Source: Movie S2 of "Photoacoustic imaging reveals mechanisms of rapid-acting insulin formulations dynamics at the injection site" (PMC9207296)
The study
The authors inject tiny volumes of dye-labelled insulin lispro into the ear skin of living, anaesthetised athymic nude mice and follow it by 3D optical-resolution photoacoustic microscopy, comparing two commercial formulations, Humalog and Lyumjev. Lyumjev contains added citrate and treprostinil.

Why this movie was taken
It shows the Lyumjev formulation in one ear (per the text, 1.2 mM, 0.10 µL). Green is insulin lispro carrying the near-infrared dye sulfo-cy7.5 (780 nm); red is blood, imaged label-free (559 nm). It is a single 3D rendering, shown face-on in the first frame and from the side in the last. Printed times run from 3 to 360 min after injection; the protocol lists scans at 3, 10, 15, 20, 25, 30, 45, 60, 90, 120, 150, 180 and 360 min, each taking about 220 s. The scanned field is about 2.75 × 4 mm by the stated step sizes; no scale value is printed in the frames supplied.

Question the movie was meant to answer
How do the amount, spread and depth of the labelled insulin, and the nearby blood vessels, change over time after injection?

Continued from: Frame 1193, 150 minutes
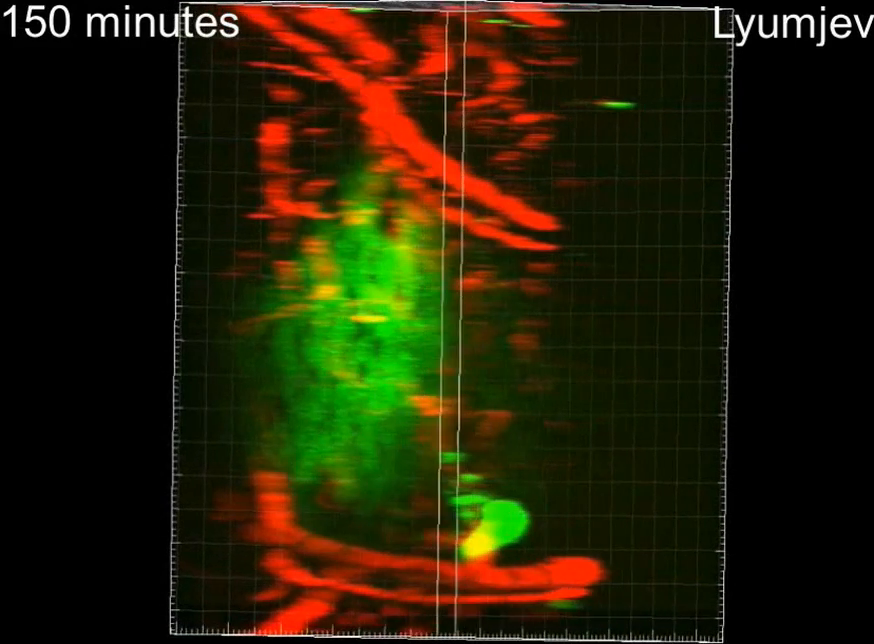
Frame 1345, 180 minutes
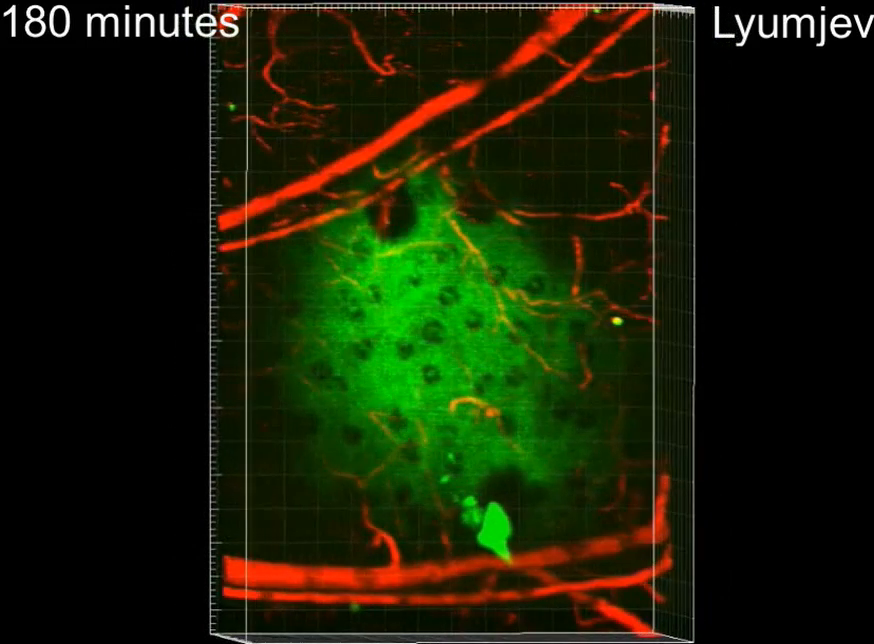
A substantial insulin reserve persists in one layer at 180 minutes, without clear loss since 150. Edge-on views either side of the scan change show the same strong, thin band fading toward the lobe end, while the lobe-bearing layer is only a faint haze outside its lobe. Turned nearly face-on, the depot is if anything slightly stronger than at 150 minutes, so the paler 150-minute view was probably a dimmer scan. The depot keeps its place between the large vessel pairs, with soft margins about a quarter wider than at 3 minutes. Binding or slow diffusion in the matrix may hold this reserve back, and most fine vessels lie on its lobe-facing side, so exchange may be partly one-sided.

The layers stay as far apart as at 120–150 minutes, so the tissue between them is still swollen.

The gaps resolve as dark rings with paler centres, as expected of hair follicles or glands excluding the dye. Fine branching vessels remain visible across the depot, which argues against widespread loss of perfusion. The lobe is still bright, consistent with trapped fluid.

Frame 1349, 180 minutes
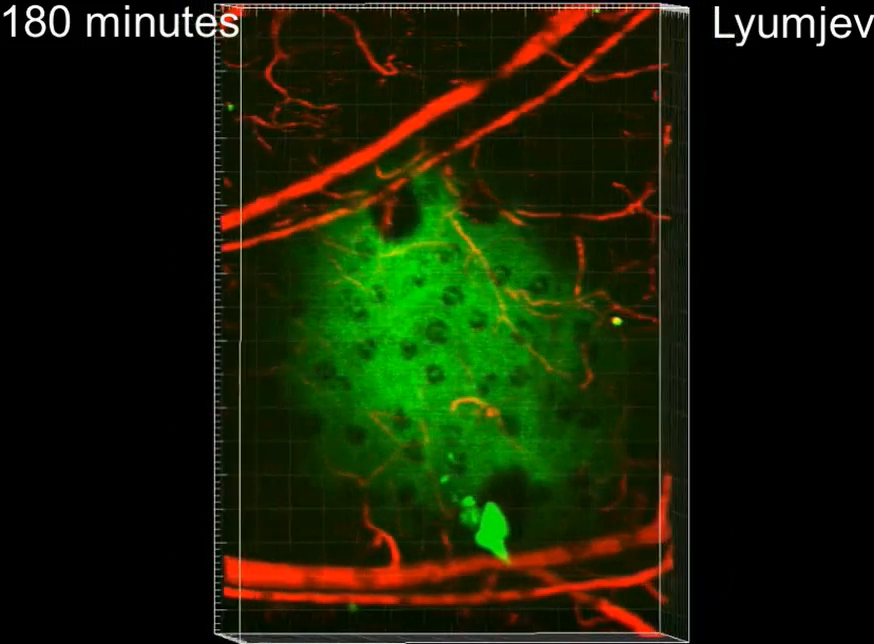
The insulin and vessels don't visibly change here: this is still the 180-minute scan, turned only slightly nearer face-on, so it adds no evidence of drainage.

The view does clarify what shapes the remaining reserve. The notch is a nearly dye-free pocket with a short vessel segment crossing it in projection, bordered by the thinner upper vessel and by insulin. Denser tissue around that vessel, or a fascial boundary, probably kept fluid out; quick local clearance is less likely, because the notch was there in early scans. A second dye-poor patch beside the lobe is larger than the follicle-like rings and may likewise be tissue the injected fluid bypassed.

A single scan shows only how much insulin remains, not its current rate of loss.

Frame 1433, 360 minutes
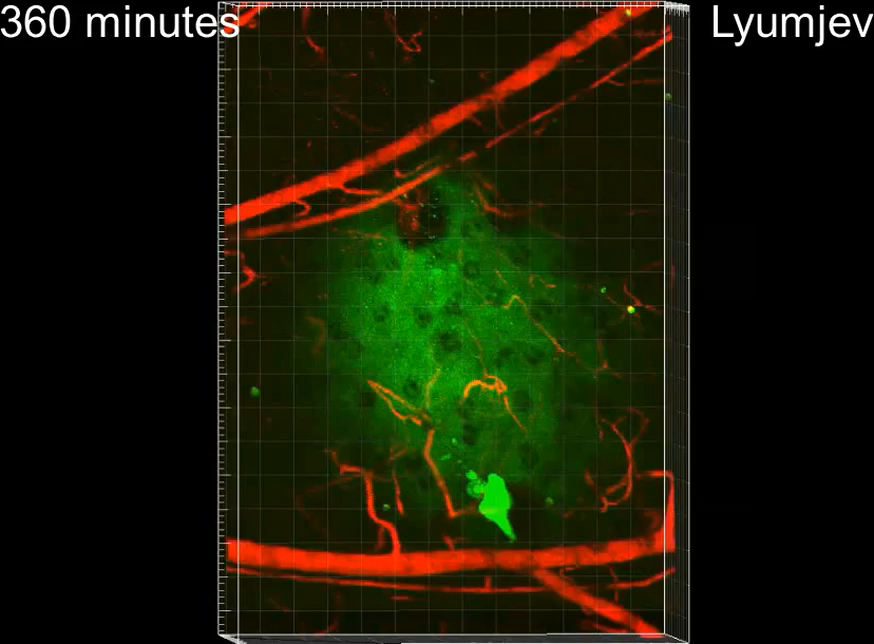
Over the next three hours, while the mouse was awake, the remaining layer probably lost more insulin without moving far. In nearly matched face-on views the depot is about 15% dimmer at 360 minutes, and its detectable area is smaller by about a quarter because its edges fade, yet it keeps its place between the vessel pairs. That fits slow drainage from matrix-held insulin better than outward spread, although remounting the ear could alter focus. Small bright dye specks now dot the notch and the nearby depot; they may be retained dye or noise. The signal can't say whether the leftover dye still sits on intact insulin. The lobe stays bright, so it still looks like poorly exchanging trapped fluid.

The vessels have also changed. The thinner partner in each large pair, probably the artery, has narrowed further, most clearly beside the lobe, while its wide partner changes less. Waning treprostinil could let arteries constrict, but waking, renewed anaesthesia and ear temperature could too. Fine vessels fade near the notch but appear more clearly toward the lobe; this mixed pattern suggests altered local flow or focus, not uniform loss of perfusion.

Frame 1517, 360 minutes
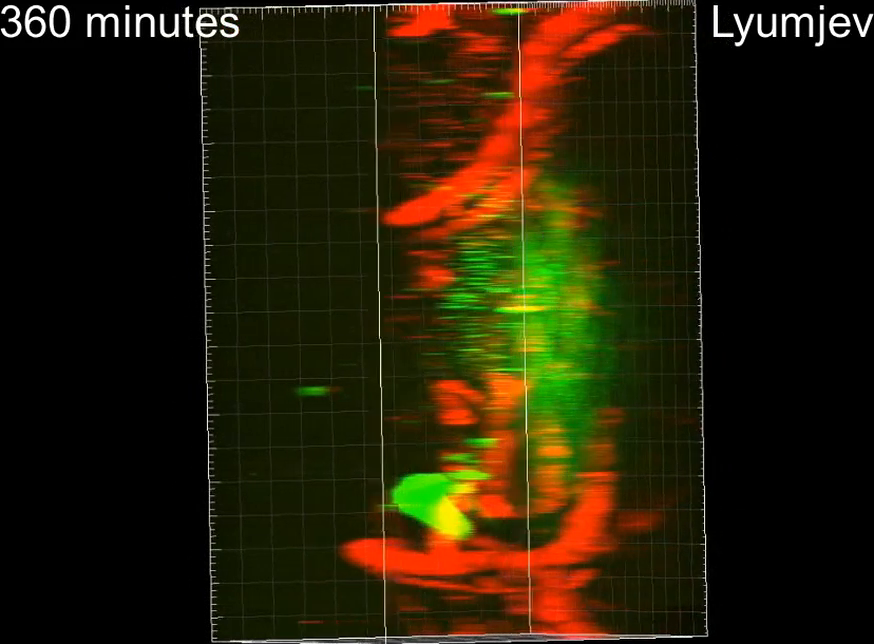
The leftover insulin still sits mainly in one tissue layer, with the trapped lobe apart from it. This is the same 360-minute scan turned toward its side, so the narrowing isn't drainage. The layer now looks like a soft, moderately bright band fading toward the lobe end, but the view isn't fully edge-on, so its softness says nothing about further loss.

The turn shows that the specks seen face-on lie apart from this layer. On the lobe's side, the once continuous sheet has given way to separate dye spots, stretched along depth by coarse resolution and densest toward the notched end. They could be small pockets of retained fluid, aggregates, or phagocytes that took up labelled insulin. Weak background speckle could contribute, since the blood signal shows similar streaks beyond the depot, but the dye spots cluster over the injection site.

The lobe overlaps blood signal as a nearby vessel branch passes across it, so this isn't uptake.

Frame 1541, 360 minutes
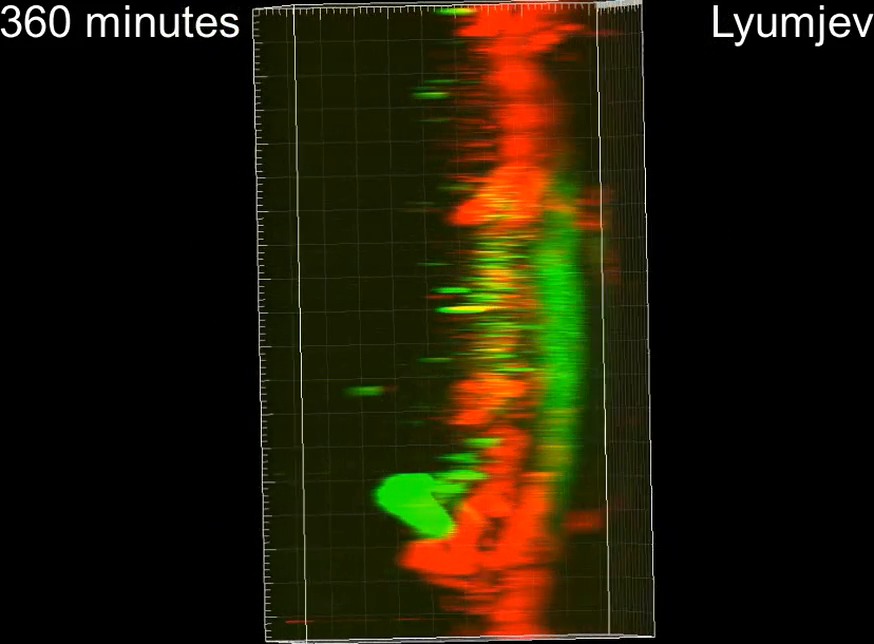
The injection site has largely lost its swelling by 360 minutes. Now edge-on, the lobe and the main insulin layer lie more than a quarter closer together than at 180 minutes, only about a quarter farther apart than at 3 minutes, and the wide signal-poor gap has mostly closed. Oedema fluid has probably drained through lymphatics or returned to capillaries while the mouse was awake, though remounting the ear may also have changed its shape.

The main layer still holds a substantial reserve: the turn condenses it into a clean, fairly strong band that thins toward the lobe end, only modestly weaker than at 180 minutes. Late loss therefore rests mainly on the face-on dimming. Most blood signal lies on the band's lobe-facing side, so exchange may be mainly one-sided. Insulin there probably leaves slowly because it is bound to matrix or has farther to diffuse.

The lobe separates fully from the vessels, confirming that its overlap with blood was projection. Many dye spots share the fine vessels' depth, so perivascular phagocytes or lymphatic dye are possible; isolated spots away from the depot make background speckle more likely than I allowed.

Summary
Lispro injected into skin must cross the matrix, generally as dimers or monomers, to reach capillaries, and some can drain through lymphatics. Here the dye reports that journey, though not whether the insulin is intact. At 3 minutes the dose is an uneven depot between two large vessel pairs, already split into two sheets with many fine vessels between them. By 10 minutes it has evened out within them. The lobe-bearing sheet thins from 30–45 minutes and is nearly gone by 120–150, while the other remains a strong band at 180 and a reduced one at 360. A dense lobe enlarges over the first 45 minutes and stays bright throughout, probably as trapped fluid.

The tissue also swells. The distance between lobe and opposite sheet grows by about three-quarters from 3 to 90–120 minutes, holds to 180, and falls back to about a quarter above its start by 360. Oedema is the likeliest cause.

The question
The movie answers partly. Amount falls first in one sheet (45–60 minutes, edge-on) and probably later in the other (180 versus 360, face-on). Display saturation and scan-to-scan brightness prevent a rate; a dip at 150 minutes reverses by 180. Spread is modest: detectable area grows by about a third and width by a quarter between 3 and 180 minutes, within the large vessel pairs. Depth changes because one sheet empties and the sheets are pushed apart, with no visible migration between them. Large vessels show no clear dilation after 3 minutes, but fine vessels over the depot become more distinct by 10–20. These fade between 45 and 90 minutes, and the thinner large vessels, probably arteries, narrow from 90 minutes and further by 360. This fits a treprostinil effect that wanes, but there is no pre-injection frame and focus shifts as tissue swells.

The companion Humalog movie, one ear, also shows two sheets, earlier loss of one, a persistent lobe and area growth of nearly a third. Those features aren't specific to Lyumjev, and the pair can't show which insulin is absorbed faster.

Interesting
1. Swelling is the clearest difference from Humalog, whose sheets separate by only about 10–35% and partly return by 180 minutes. Citrate is reported to raise vascular permeability and treprostinil to dilate vessels (PMC7698997), so leaked plasma is plausible. I am confident of the changing separation, less so of its cause. Injecting each excipient without insulin, with labelled albumin in the blood to show leakage, would test this.

2. Two sheets empty unequally. They may be the skins on opposite ear faces, separated by cartilage, with different doses or access to capillaries and lymphatics. Defocus could exaggerate the loss: a related setup had a focal depth of about 300 µm (PMC9534965), and swelling moves the fading sheet. Refocusing on each sheet, and histology, would help separate these.

3. In the Humalog ear, dye fills a branching network outside the depot, probably lymphatics, which related work images in the mouse ear outside the injected mass (PMC9534965). No such network appears here. Lyumjev may send less insulin that way, or the needle may simply have missed a lymphatic. Repeated injections with labelled lymphatics would decide.

4. The rings have two stages. Bright rings at 3 minutes are gone by 10, before either sheet fades, so fluid evening out probably erased them. Larger dark rings appear at 45–60 minutes as one sheet thins, probably follicles of the other. Histology matched by depth would check this.

